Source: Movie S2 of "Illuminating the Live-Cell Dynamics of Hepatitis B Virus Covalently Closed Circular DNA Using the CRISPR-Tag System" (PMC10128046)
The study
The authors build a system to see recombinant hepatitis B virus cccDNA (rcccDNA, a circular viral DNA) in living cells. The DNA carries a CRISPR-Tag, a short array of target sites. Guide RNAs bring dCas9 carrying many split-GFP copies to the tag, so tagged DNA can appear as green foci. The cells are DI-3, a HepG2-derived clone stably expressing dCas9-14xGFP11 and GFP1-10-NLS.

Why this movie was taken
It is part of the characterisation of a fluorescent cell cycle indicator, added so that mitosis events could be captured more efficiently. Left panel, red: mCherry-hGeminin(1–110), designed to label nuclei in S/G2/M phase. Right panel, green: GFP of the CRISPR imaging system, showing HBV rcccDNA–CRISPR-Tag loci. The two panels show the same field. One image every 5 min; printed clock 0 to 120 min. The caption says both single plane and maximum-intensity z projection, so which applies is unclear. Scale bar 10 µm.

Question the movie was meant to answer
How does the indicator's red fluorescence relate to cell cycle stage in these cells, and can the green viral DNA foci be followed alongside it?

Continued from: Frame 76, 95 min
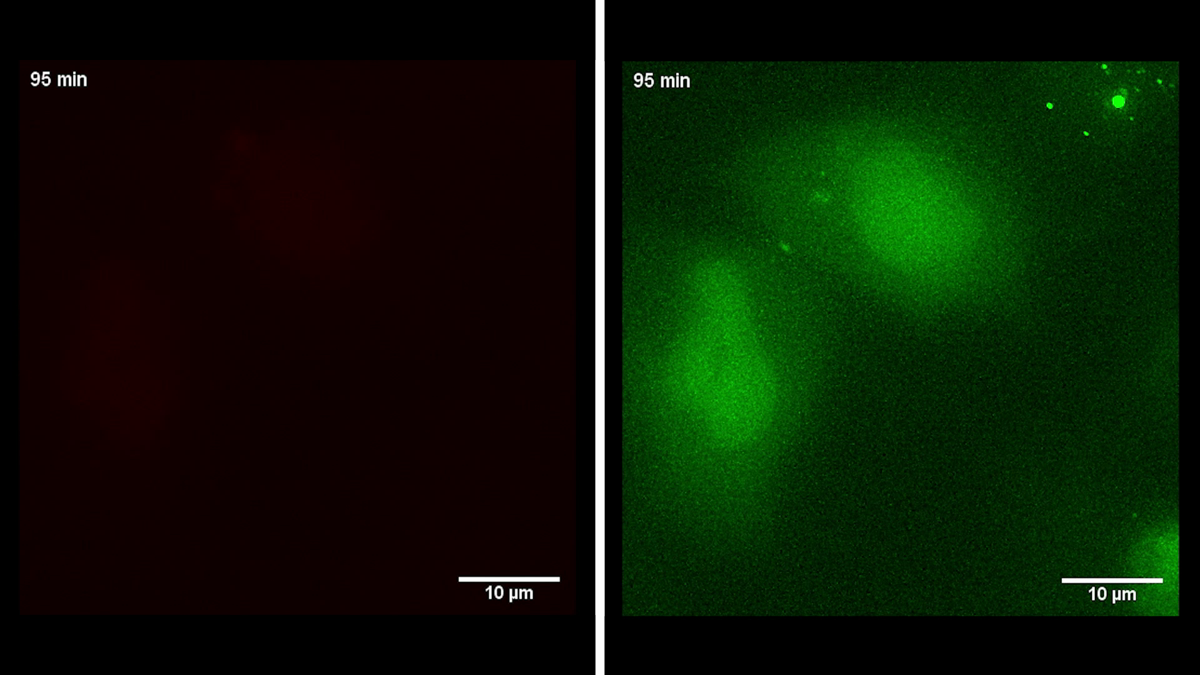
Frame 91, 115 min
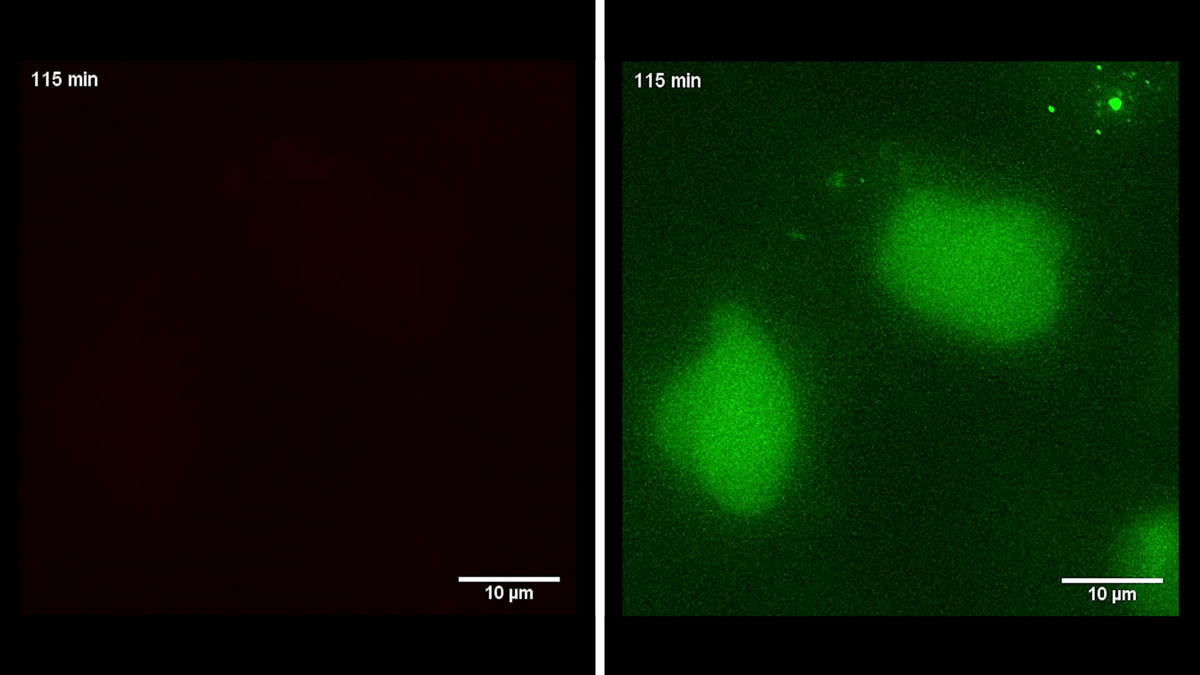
Both daughters are now in early G1, with working nuclei that import and enlarge. The nuclear GFP pool rises mainly by 100–105 min while the cytoplasmic haze clears, so the resealed envelopes both import the NLS-bearing pool and retain it. Between 100 and 115 min the compact nucleus widens from about 18 by 12 to 19 by 14 µm, fastest before 105 min. The tapered one broadens mainly after 105 min, to about 20 by 13 µm, and keeps its point. Import of proteins and water, chromatin decondensation and envelope growth probably drive this, although flattening as the cells respread would also widen the outlines. The nuclear centres move from about 24 to 28 µm apart as the daughters spread.

mCherry-hGeminin has fallen to about 2% of its pre-mitotic nuclear level in both daughters, as expected if APC/C-Cdh1 stays active. Faint mCherry persists in the cytoplasm where the irregular GFP patch lies, favouring autofluorescent or lysosomal material over viral DNA. The speck between the daughters dims and still shows no mCherry, so it differs from the patch.

No rcccDNA focus is resolved in either nucleus. A tiny spot beside the patch lies outside the nucleus and cannot be identified, so inheritance remains undetermined.

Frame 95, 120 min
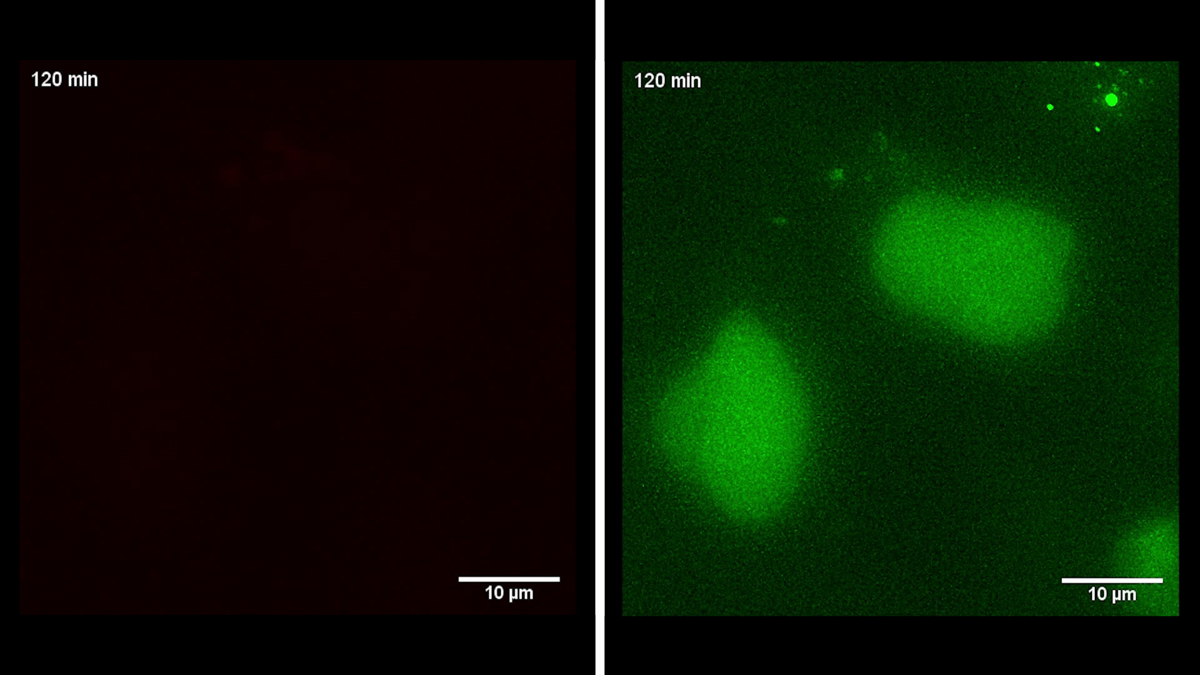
Both daughters remain in early G1, and their nuclei are still widening gently. Their projected areas grow by about 6–7% in 5 min, to roughly 20 by 14 µm and 20 by 14 µm, no slower than in the previous interval. Nuclear GFP becomes about 4–5% dimmer at its plateau while its integrated amount barely changes, so import looks near balance and the existing pool spreads over a larger or flatter nucleus. The tapered nucleus loses its narrow tip but keeps a dimmer side lobe, probably a thinner or out-of-focus part of a still irregular envelope. mCherry-hGeminin stays near background, consistent with continued APC/C-Cdh1 activity.

In this cell, the indicator was nuclear before mitosis, spread through the cell as the envelope opened at 45–50 min, and fell from 70–75 min, around mitotic exit. It marks mitosis well but cannot separate S from G2.

The rcccDNA foci could be followed only until about 45 min; single compact spots at 65–75 min could not be linked to them. Neither daughter nucleus shows a convincing focus, and the tiny spot beside the cytoplasmic patch has dimmed nearly to noise. In a companion movie, HBV foci also leave the chromosomes in mitosis and later disappear, so exclusion from the nuclei and loss is plausible here. Haze, focus or unbound dCas9 could still explain the absence.

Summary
One HepG2-derived cell passes through mitosis. At 0 min its closed nucleus holds mCherry-hGeminin(1–110), a fragment known to accumulate from S phase and to be destroyed through the APC/C, and a diffuse GFP pool, probably mostly dCas9 complexes not bound to the tag, with a few candidate rcccDNA foci. From about 25 min the nucleus folds, and from 30 min grooves branch through it. The envelope becomes leaky by 45 min, releasing mCherry, and opens fully by 50 min, when GFP also spreads through the cell. The cell rounds up by 65 min, and a faint central band at 60–70 min, at right angles to the later division axis, is probably the metaphase plate. mCherry starts to fall between 70 and 75 min, and the cell is furrowing by 80 min. GFP persists, so proteolysis, probably by APC/C-Cdc20 and then Cdh1, explains the loss. The daughters look separate by 85 min. Both begin to concentrate the remaining mCherry and GFP in new nuclei by 90 min, and the nuclei are distinct by 95 min, implying resealed envelopes and resumed import. These nuclei are still widening gently at 120 min, with almost no mCherry and no convincing rcccDNA foci.

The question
The movie answers this partly. For the indicator the answer is clear in this one cell: mCherry-hGeminin is nuclear before mitosis (0–40 min), spreads through the cell as the envelope opens (45–50 min), falls from 70–75 min, halving about every 6 min, and is near background in G1 daughters (95–120 min). It flags mitosis well, but cannot separate S from G2, and S-phase onset was not filmed. GFP can be recorded alongside it, and candidate rcccDNA foci are visible until about 45 min. They cannot be tracked through division: none is followed at 50 min, the compact spots at 65–70 and 75 min have no traceable origin, and neither daughter nucleus shows one at 120 min. Inheritance remains unanswered.

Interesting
1. mCherry-hGeminin leaves the nucleus by 45 min, but GFP only by 50 min. Pores may open before the envelope fragments, holding back large dCas9 complexes. The order is clear here; the cause is moderately likely. Image every 10–20 s with inert nuclear proteins of graded size and a nucleoporin marker.

2. Candidate foci vanish around envelope opening, compact spots flash at 65–75 min, and no focus returns although GFP refills both nuclei. In a companion movie with labelled chromosomes, HBV foci stay visible in mitosis but float off the chromosomes and later disappear. The viral DNA may therefore drift free and be left out of the new nuclei; dCas9 leaving the tag is possible but less favoured. The absence is fairly certain within the imaged focus; its cause is unproven. Follow daughters for hours in full z-stacks with a chromatin marker, then fix them for DNA FISH against rcccDNA, with untagged DNA as a control for false foci.

3. The nucleus folds about 20 min before the envelope opens. Microtubule pulling in late G2 or prophase is plausible, but confidence is low because interphase nuclei also fold. Label lamin and microtubules, inhibit dynein, and compare many cells.

